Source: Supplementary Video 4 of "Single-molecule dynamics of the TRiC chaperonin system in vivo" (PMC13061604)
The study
The authors track single molecules in living human U-2 OS cells to examine how the chaperonin TRiC and its co-chaperone prefoldin (PFD) behave towards proteins during and after their synthesis.

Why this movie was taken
It belongs to the experiments on actin while it is being translated. Magenta is PFD, with a HaloTag on its PFD4 subunit, sparsely labelled with the dye JF646 (about 9% of molecules). Green is MS2 coat protein fused to GFP (MCP-GFP), which binds 24 MS2 stem-loops in the 3' untranslated region of the β-actin mRNA; it marks the mRNA, not the actin protein. Unbound MCP-GFP is directed to the nucleus to lower the cytosolic background. No drug treatment is stated in the caption. Single merged two-colour panel; both channels were recorded simultaneously in TIRF mode at 37 °C, with 50 ms exposures. The printed clock runs from 00:00 to 00:05 s. Scale bar 5 µm.

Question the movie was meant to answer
How are PFD spots and actin mRNA spots positioned and moving relative to each other in the cytosol, and does any spot of one colour stay with one of the other, and for how long?

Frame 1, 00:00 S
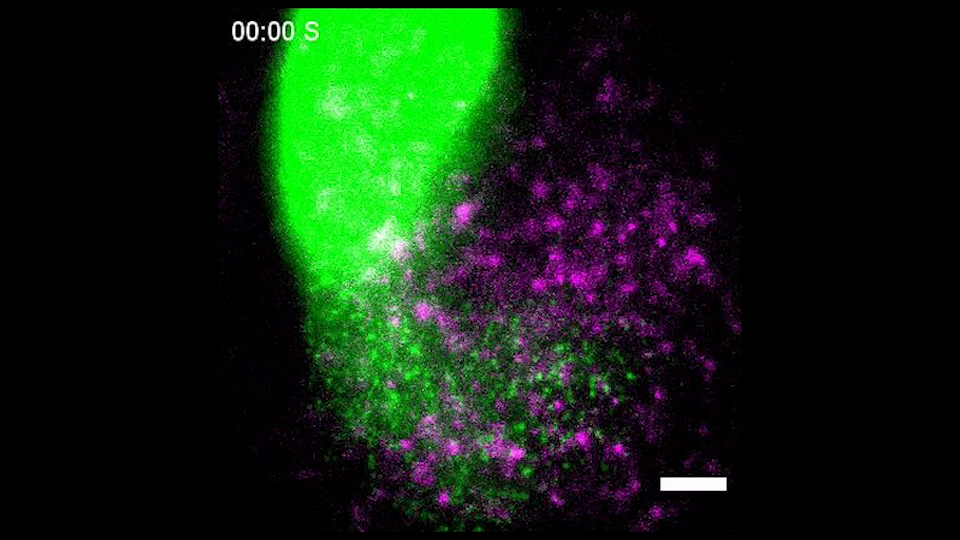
Actin cannot fold unaided: its nascent chain emerges from ribosomes on β-actin mRNA, and prefoldin (PFD), a jellyfish-shaped hexamer, is known to hold such unfolded chains and pass them to the TRiC chamber. The experiment asks whether PFD visits actin while it is still being made and, if so, how long it stays. MCP-GFP reports the mRNA only, so neither the nascent actin nor active translation is directly visible.

In this U-2 OS cell, unbound MCP-GFP fills the nucleus to saturation, as designed, and actin mRNAs appear as small cytosolic puncta, concentrated on one side of the nucleus. PFD extends more widely, into cytosol beside the nucleus where few mRNAs are detectable, fitting a chaperone that serves many clients. Its compact spots are probably molecules slowed or held during the 50 ms exposure, while the haze between them likely includes freely diffusing PFD. PFD signal over the nucleus could be nuclear or in the thin cytoplasm beneath it.

Most PFD spots here sit apart from mRNA, though a few overlap or adjoin it in the crowded region. One frame cannot separate binding from chance overlap, and with about 9% of PFD labelled, an mRNA lacking a PFD spot may still have dark PFD on it.

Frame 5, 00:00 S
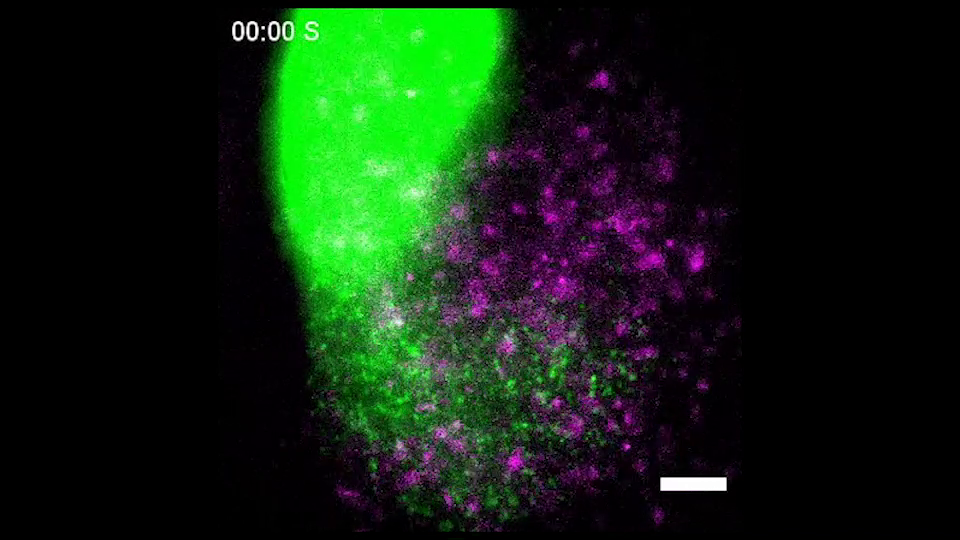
PFD is exploring the cytosol much faster than the actin mRNAs move. Within about 0.2 s, most PFD spots have vanished, moved or been replaced, including most of those overlying the nucleus, whereas several mRNA puncta, such as a close pair near the outer edge of the mRNA-rich zone, keep nearly the same positions. This contrast fits a small chaperone that diffuses freely between brief contacts, and bulky mRNPs that are probably loaded with ribosomes or tethered to the cytoskeleton, though neither load nor tether is visible. Diffusion out of the thin TIRF layer and dye blinking would also remove PFD spots.

A minority of PFD spots are steadier and already have no detectable mRNA beside them: two about 2 µm apart at the nucleus-facing border of the mRNA zone, two in the mRNA-poor cytosol beyond it, and one near the far cytosolic edge. They are perhaps held by other clients. PFD briefly overlapped mRNA in the crowded zone, but I can follow no clear pair through the whole interval. A PFD patch now adjoins mRNA signal below the nucleus; whether it stays will help separate binding from a chance crossing.

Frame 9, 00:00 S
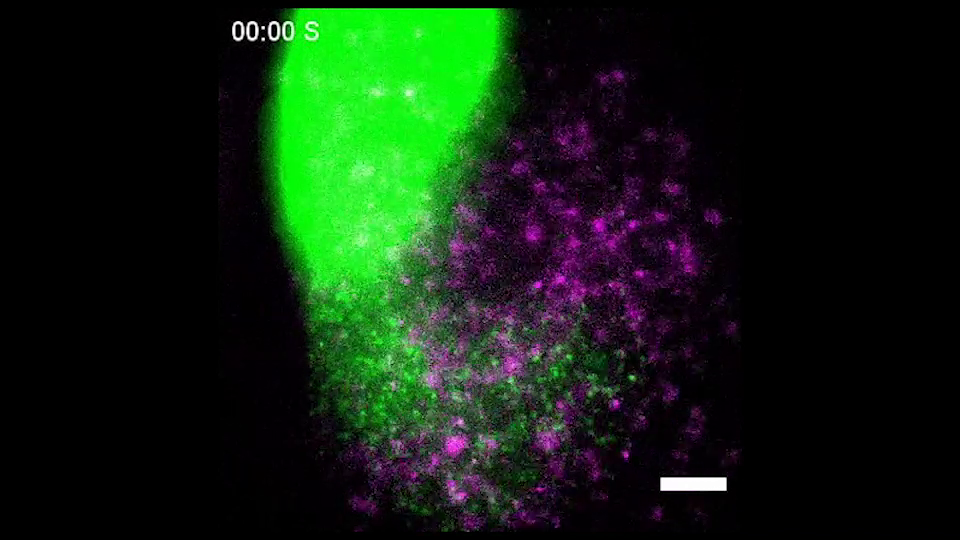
PFD is now showing two behaviours: most molecules pass through, while a few stay in place across successive exposures. The PFD patch touching MCP-GFP signal below the nucleus lasted most of this interval while drifting roughly half a micron, then faded almost completely. This looks like a brief stop rather than a single-frame crossing, and could be a visit to a nascent chain. In such crowded mRNA signal, though, I cannot assign it to one mRNA, and bleaching or leaving the TIRF layer could end it just as dissociation would.

Lasting stops also occur away from detectable actin mRNA. Two neighbouring PFD spots in the mRNA-poor cytosol beside the nucleus stay almost fixed throughout, probably held by other clients or by unlabelled mRNAs being translated. A large spot at the far cytosolic edge has dispersed or been replaced.

The mRNAs keep to their places better than PFD does: both members of the close pair near the outer edge of their zone are still there, one of them shifting by only a few tenths of a micron.

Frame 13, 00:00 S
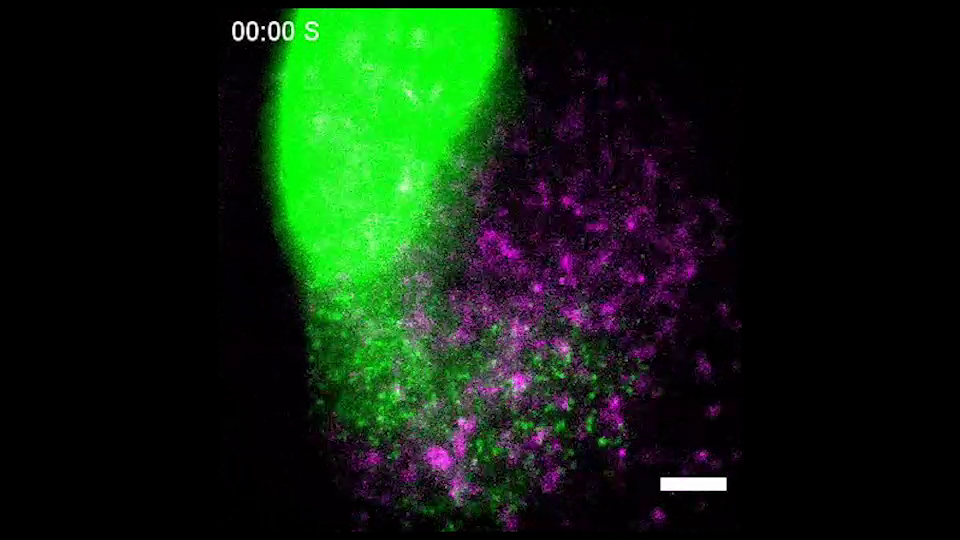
PFD's longest stops in this interval are again away from detectable actin mRNA. One of the two PFD spots beside the nucleus that I noted before stays sharply in place, and its fainter neighbour does too. Two more hold their positions at the outer border of the mRNA zone, with mRNA puncta nearby but none steadily overlapping. Such stillness suggests PFD held by something large, perhaps ribosomes making other clients or actin from unlabelled mRNA.

The mRNA puncta hold position for a few exposures, but some then fade, including one at the outer edge of their zone, probably by leaving the TIRF layer.

A bright PFD spot now overlaps mRNA signal inside the crowded zone, but I cannot trace it back as a single spot, so it may be a chance crossing. The unusually large, bright PFD patch farther below the nucleus shifts early, then nearly stops; it probably contains several molecules, with no matching mRNA punctum.

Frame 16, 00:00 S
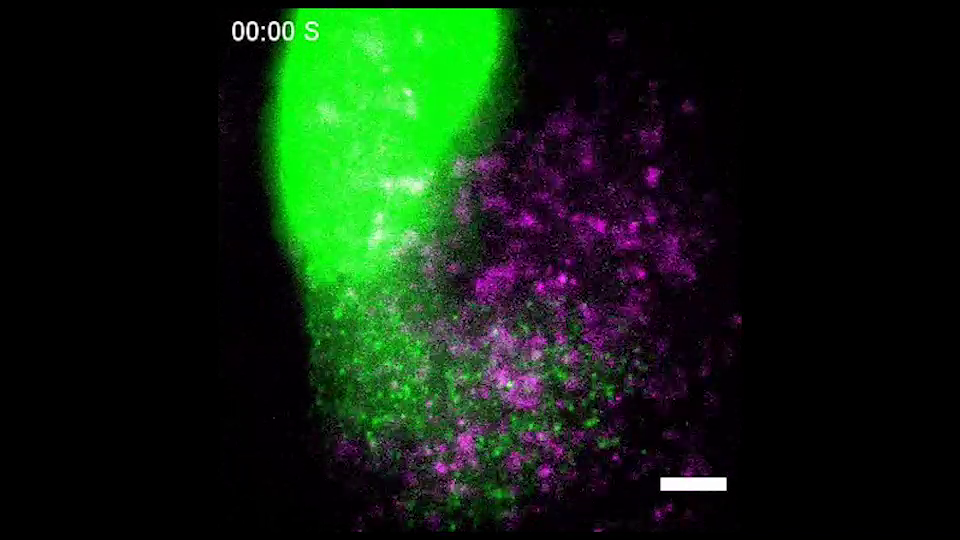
PFD is still mostly passing through, while its steadiest stops continue away from actin mRNA. The two neighbouring PFD spots at the nucleus-facing border of the mRNA zone keep their places to the last exposure, and so do spots in the mRNA-poor cytosol and a compact one farther from the nucleus; none carries evident mRNA. A compact PFD spot at the nuclear edge, by contrast, is lost after holding for about half a second; it may have released what held it, but bleaching or leaving the TIRF layer would look the same. A PFD spot overlying the nucleus also stays put, though its depth is unclear.

The bright PFD overlap in the crowded mRNA zone now looks less like a lasting bond: the PFD signal broadens and jumps by a micron or more between exposures, suggesting different or moving molecules. One mRNA punctum there does keep PFD signal on or beside it over the last two exposures, a possible short visit. The large PFD patch below the nucleus disperses almost at once, so its apparent stop was brief. Several mRNA puncta remain near their earlier places.

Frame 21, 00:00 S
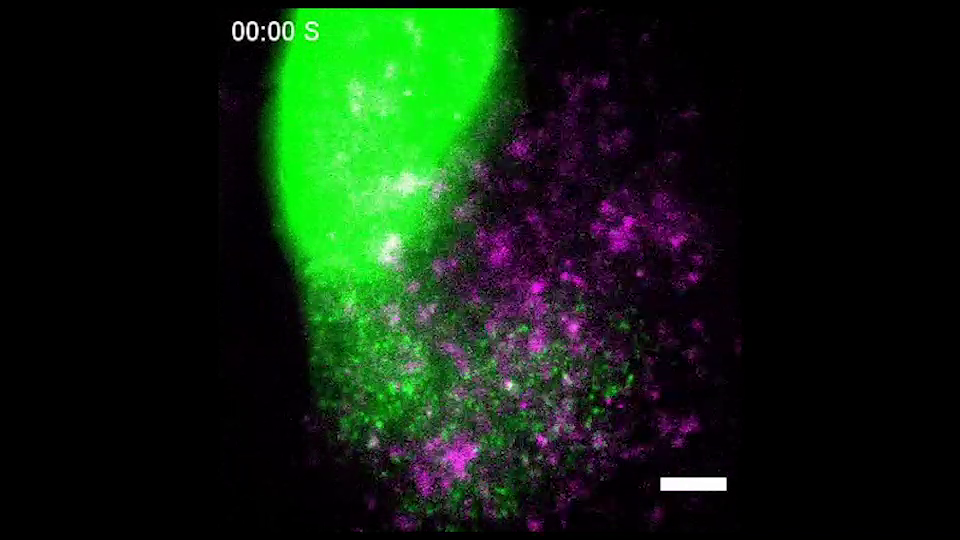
PFD now coincides with one actin mRNA. The mRNA punctum flagged earlier as a possible short visit, in the crowded zone, stays in place with PFD signal on or against it through every new exposure, at first as part of the broad PFD patch beside it. As that patch breaks up and moves off, PFD on the mRNA strengthens, and only in the last two exposures does a compact PFD spot sit on it. This could be PFD held on the translating complex by nascent actin for one or two tenths of a second, but a crossing from the dense patch is not excluded, and translation itself is not visible.

The compact PFD spot farther from the nucleus, without evident mRNA, also stays fixed but dims by the end, so long stops are not specific to β-actin. Two spots at the nucleus-facing border and one in mRNA-poor cytosol hold as well. Elsewhere PFD still redistributes between exposures; a bright cluster gathers below the mRNA-rich zone only at the last one. Some mRNA puncta at the zone's outer edge barely shift, again consistent with slow mRNPs.

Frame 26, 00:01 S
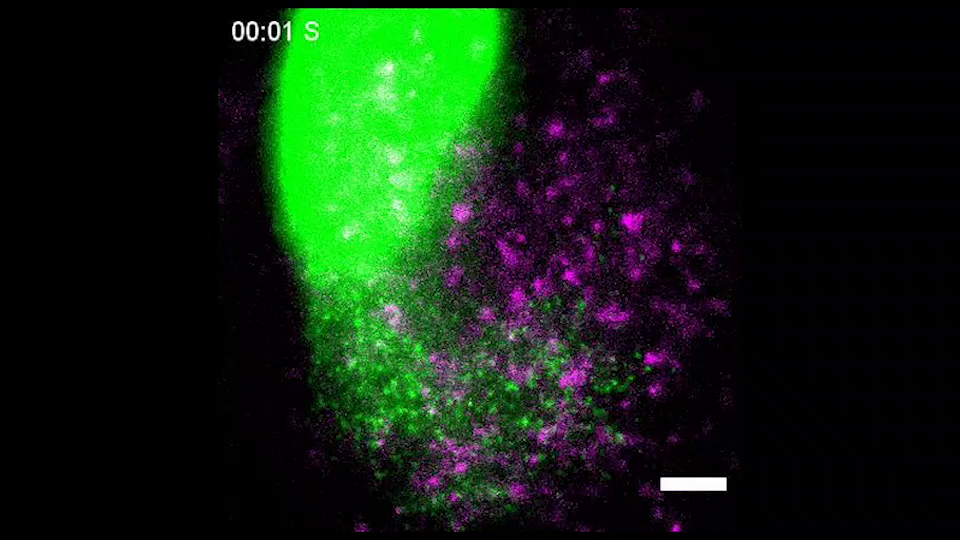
PFD has now left the actin mRNA it was visiting, while the mRNA stays behind. In the crowded zone, the punctum that carried PFD loses most of that signal within the first new exposure, then remains at the same spot as mRNA alone to the end. The mRNA therefore did not leave the TIRF layer, so PFD either dissociated, perhaps after handing over or releasing nascent actin, or had only been crossing; the clear overlap lasted about 0.2 s. Dye bleaching or blinking remains an alternative.

Other PFD stops outlast this one. A spot at the nuclear border, without a distinct mRNA, and another just below the nucleus, within diffuse MCP-GFP signal, both hold position throughout, as if bound to large, slow partners. A broad PFD patch forms in the mRNA zone and drifts roughly half a micron over three exposures; it probably contains several molecules and follows no single mRNA. The cluster below the zone breaks up, so it was transient.

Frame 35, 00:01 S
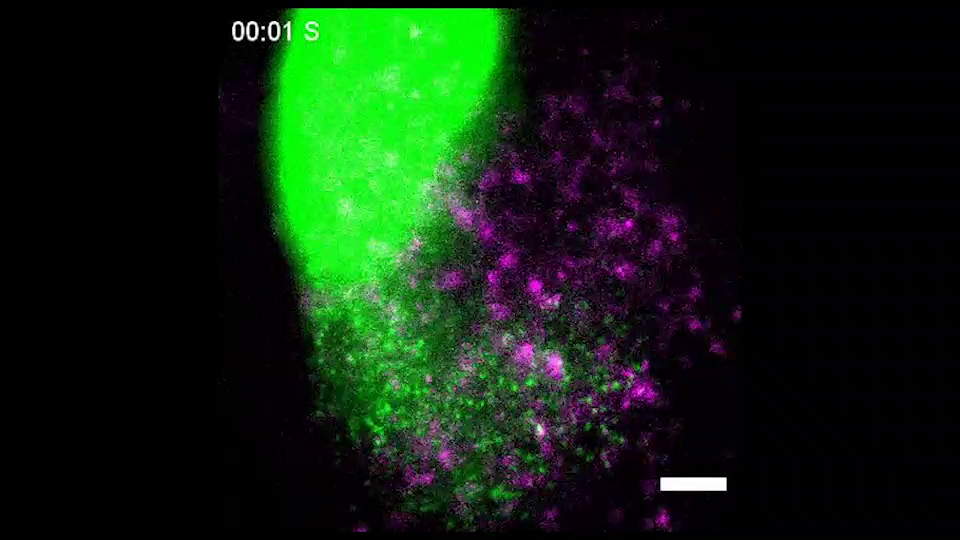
PFD is now joined by an actin mRNA in the lower part of the mRNA zone. A PFD spot had already been stopped there, within about half a micron, before mRNA was clear; after a brief blur it becomes compact again, and the mRNA signal on it then climbs about fourfold over roughly 0.25 s until both are bright in the last exposures. Either the mRNA moved up to a PFD already held on a slow complex, or that mRNA came into the TIRF layer with PFD aboard.

PFD's longest stops remain at and beyond the nucleus-facing edge of the zone, without a traceable mRNA. Two neighbouring PFD spots at that edge hold nearly the same positions, as they have from the start, and a third, in mRNA-poor cytosol, stays fixed once a bright patch there shrinks to a compact spot. This stillness suggests large, slow partners, perhaps ribosomes making other clients.

Elsewhere in the zone PFD contacts turn over faster: two bright patches overlap mRNA only in the last exposure, so they could be chance crossings. A row of mRNA puncta at the outer edge stays nearly in place while PFD comes and goes. PFD at the nuclear border spreads and shifts, and the spot just below the nucleus dims.

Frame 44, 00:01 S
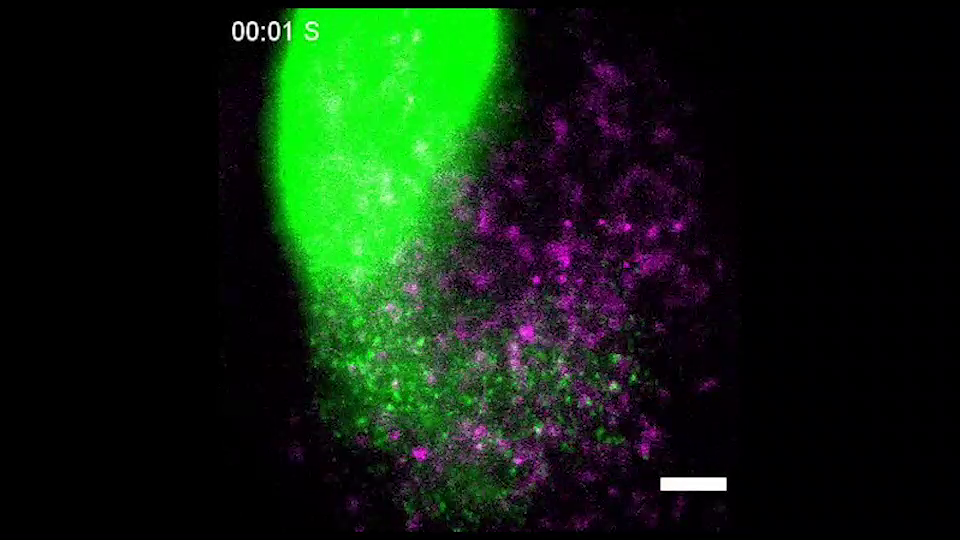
PFD now stays with one actin mRNA while most of its other contacts inside the mRNA zone fail to last. In the lower part of the zone, PFD and mRNA signals sit within about 0.2 µm of each other in every exposure, roughly 0.4 s since they came together, with PFD dimming only in the last one. The two bright patches that had just overlapped mRNA signal spread and break up within the first two new exposures, so they were probably chance crossings. The PFD cluster at the zone's outer edge disperses as quickly.

At the zone's nucleus-facing border, two compact PFD spots about 2 µm apart remain within about half a micron of their places. Two more in mRNA-poor cytosol also hold, one briefly blurred by extra PFD. Dissociation followed by rebinding at the same site could look alike, but either reading suggests slow, large partners, and none of these spots has detectable actin mRNA.

Another steady mRNA, at the outer edge, gains PFD signal only in the last exposure, too brief to judge.

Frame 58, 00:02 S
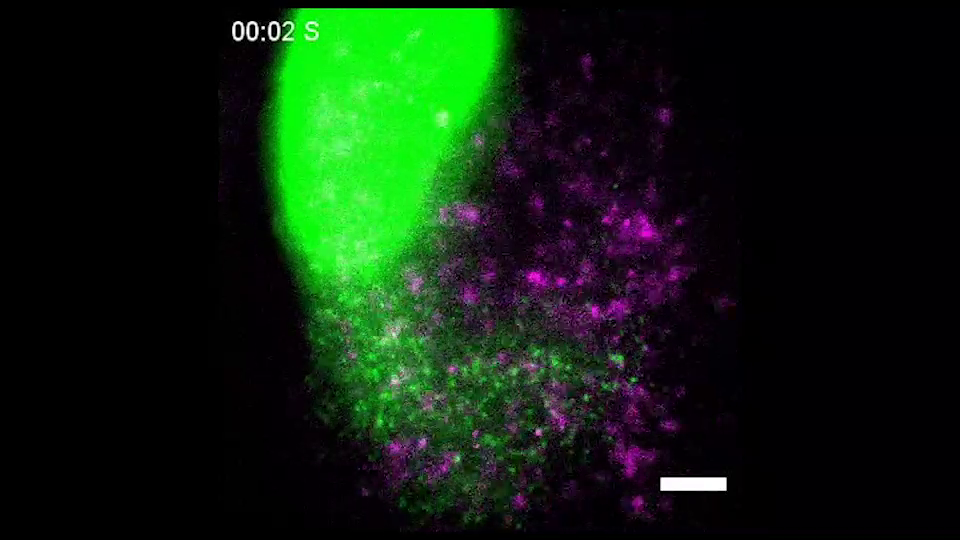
PFD now makes its most convincing stop on an actin mRNA. In the lower mRNA zone, PFD and mRNA signals stay together in every exposure, and the visit now amounts to about a second. The pair is not quite fixed: it wanders roughly half a micron and back, PFD and mRNA moving together, which favours a physical link over two neighbours that happen to be parked side by side. PFD becomes more prominent midway while the mRNA signal fades relative to it. Such a stop far exceeds a single crossing and fits PFD holding nascent actin on a slow translating complex, though one molecule staying and several exchanging would look alike.

The steady outer-edge mRNA carries PFD signal only intermittently and ends mostly without it, suggesting brief or repeated contacts rather than a lasting hold.

Stops without evident actin mRNA remain at least as stable. The two PFD spots at the nucleus-facing border keep their positions, even when passing PFD briefly blurs them, probably held by other clients. Elsewhere, large PFD patches form and disperse between exposures; the bright one now in mRNA-poor cytosol is probably another transient gathering.

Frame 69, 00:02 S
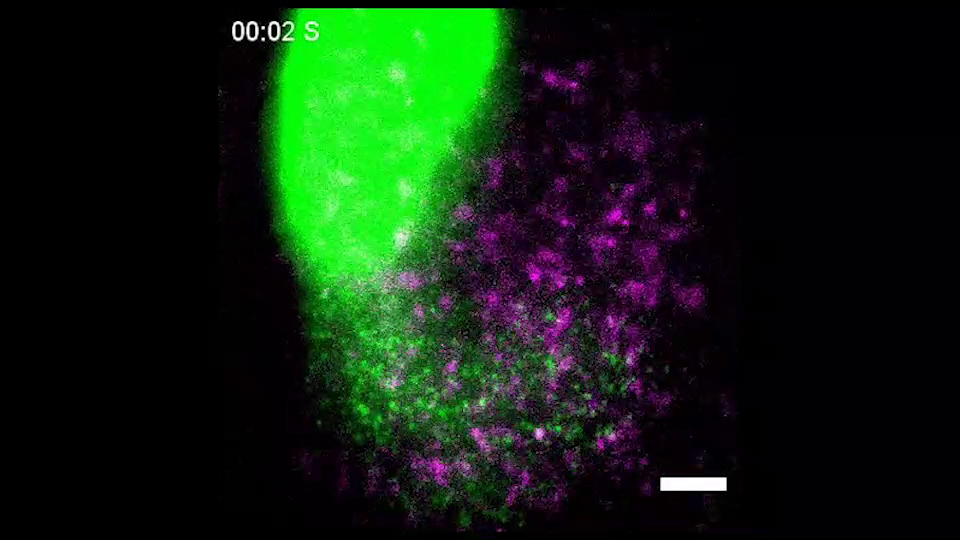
PFD is still held on the same actin mRNA, extending the clearest stop in this movie to about 1.4 s. In the lower mRNA zone the two signals remain together at nearly one place in every new exposure. The mRNA signal I described as fading is strong again, so the mRNA stayed there. That persistence fits PFD bound to nascent actin on a slow translating complex, though relays of PFD molecules would look similar.

A second PFD spot, nearer the nucleus within the mRNA zone, also barely moves, but no distinct mRNA punctum sits on it; diffuse and neighbouring mRNA signal makes it look mixed at times. It is a weak candidate.

The steady outer-edge mRNA shows the opposite: it stays put while a large PFD patch appears within about 2 µm and leaves, so proximity alone does not capture PFD. The border spots without evident mRNA still hold, while the bright patch in mRNA-poor cytosol disperses, confirming a transient gathering.

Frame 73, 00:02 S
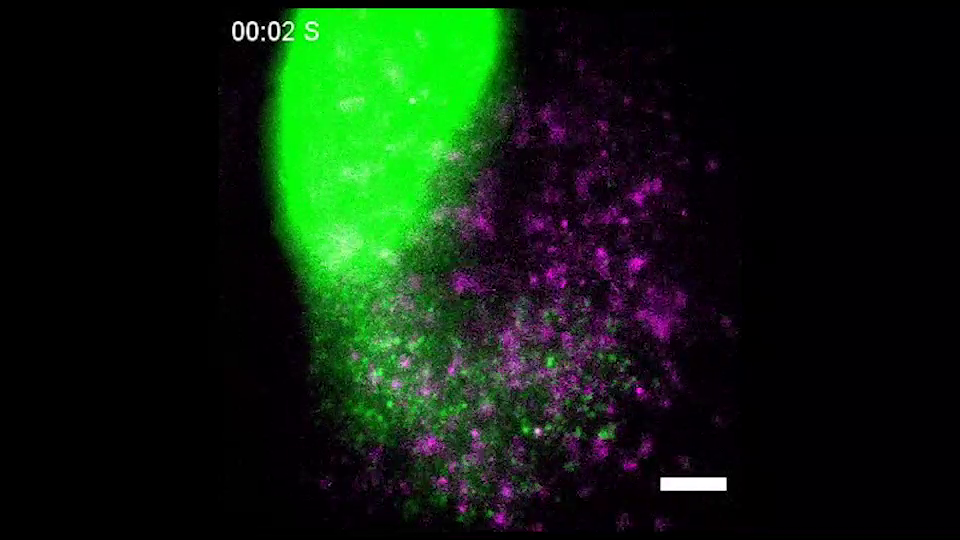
PFD remains held on the same actin mRNA, so this stop now runs to about 1.6 s. In the lower mRNA zone both signals stay together in a compact punctum, shifting only about 0.1-0.2 µm, which keeps nascent actin on a slow translating complex the likeliest anchor; neither the chain nor translation is visible.

Another mRNA, in the upper part of the zone, stays put too, but PFD comes and goes about a micron away and leaves it bare at the end. That mRNA may be untranslated, have no chain ready for PFD, or carry unlabelled PFD. The outer-edge mRNA likewise loses its overlapping PFD signal, which ends mostly beside it.

The PFD spots at the nucleus-facing border keep their positions but dim, by bleaching, release or axial movement. One in mRNA-poor cytosol stays sharply fixed, while a large PFD patch at the nuclear border forms and mostly disperses.

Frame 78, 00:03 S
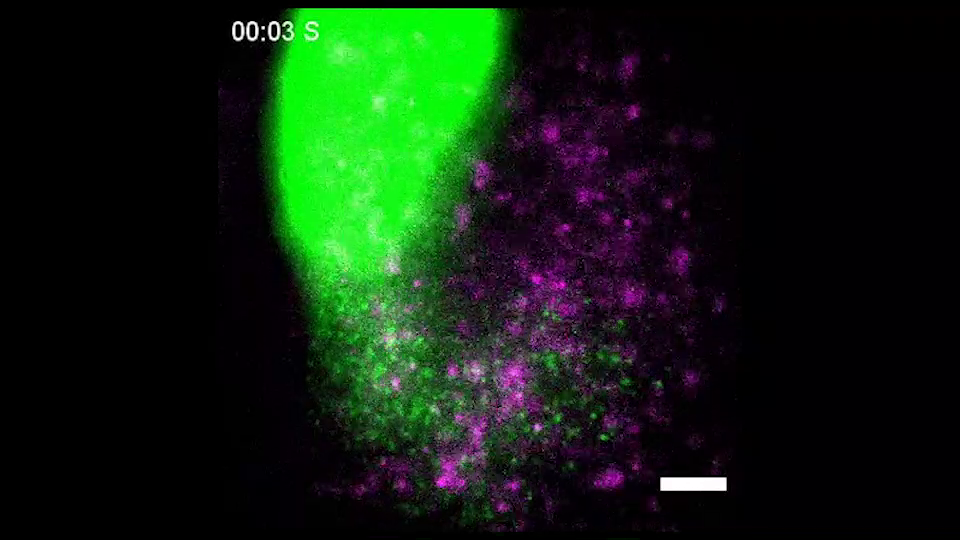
PFD remains held on the same actin mRNA, bringing this visit to roughly 1.8 s. In the lower mRNA zone, both signals stay together in every distinct exposure while PFD creeps about 0.3 µm and the mRNA somewhat less, the two never more than about 0.2 µm apart. Shared wandering since they joined supports a physical complex, probably PFD on nascent actin, over PFD parked on a separate structure nearby. Relays of PFD molecules remain possible. A neighbouring mRNA less than a micron away gains no comparable PFD and fades, so the hold is local.

The outer-edge mRNA instead receives a brief contact: a broad PFD patch arrives, overlaps or adjoins it for about 0.1 s, then leaves it largely bare. This looks like probing or chance passage.

The two PFD spots at the nucleus-facing border, dim before, blur into a patch and then reappear as a compact pair, so their dimming was not simply permanent bleaching or release; new PFD may have replaced them. Other large PFD patches in the mRNA zone form and change shape, following no single mRNA.

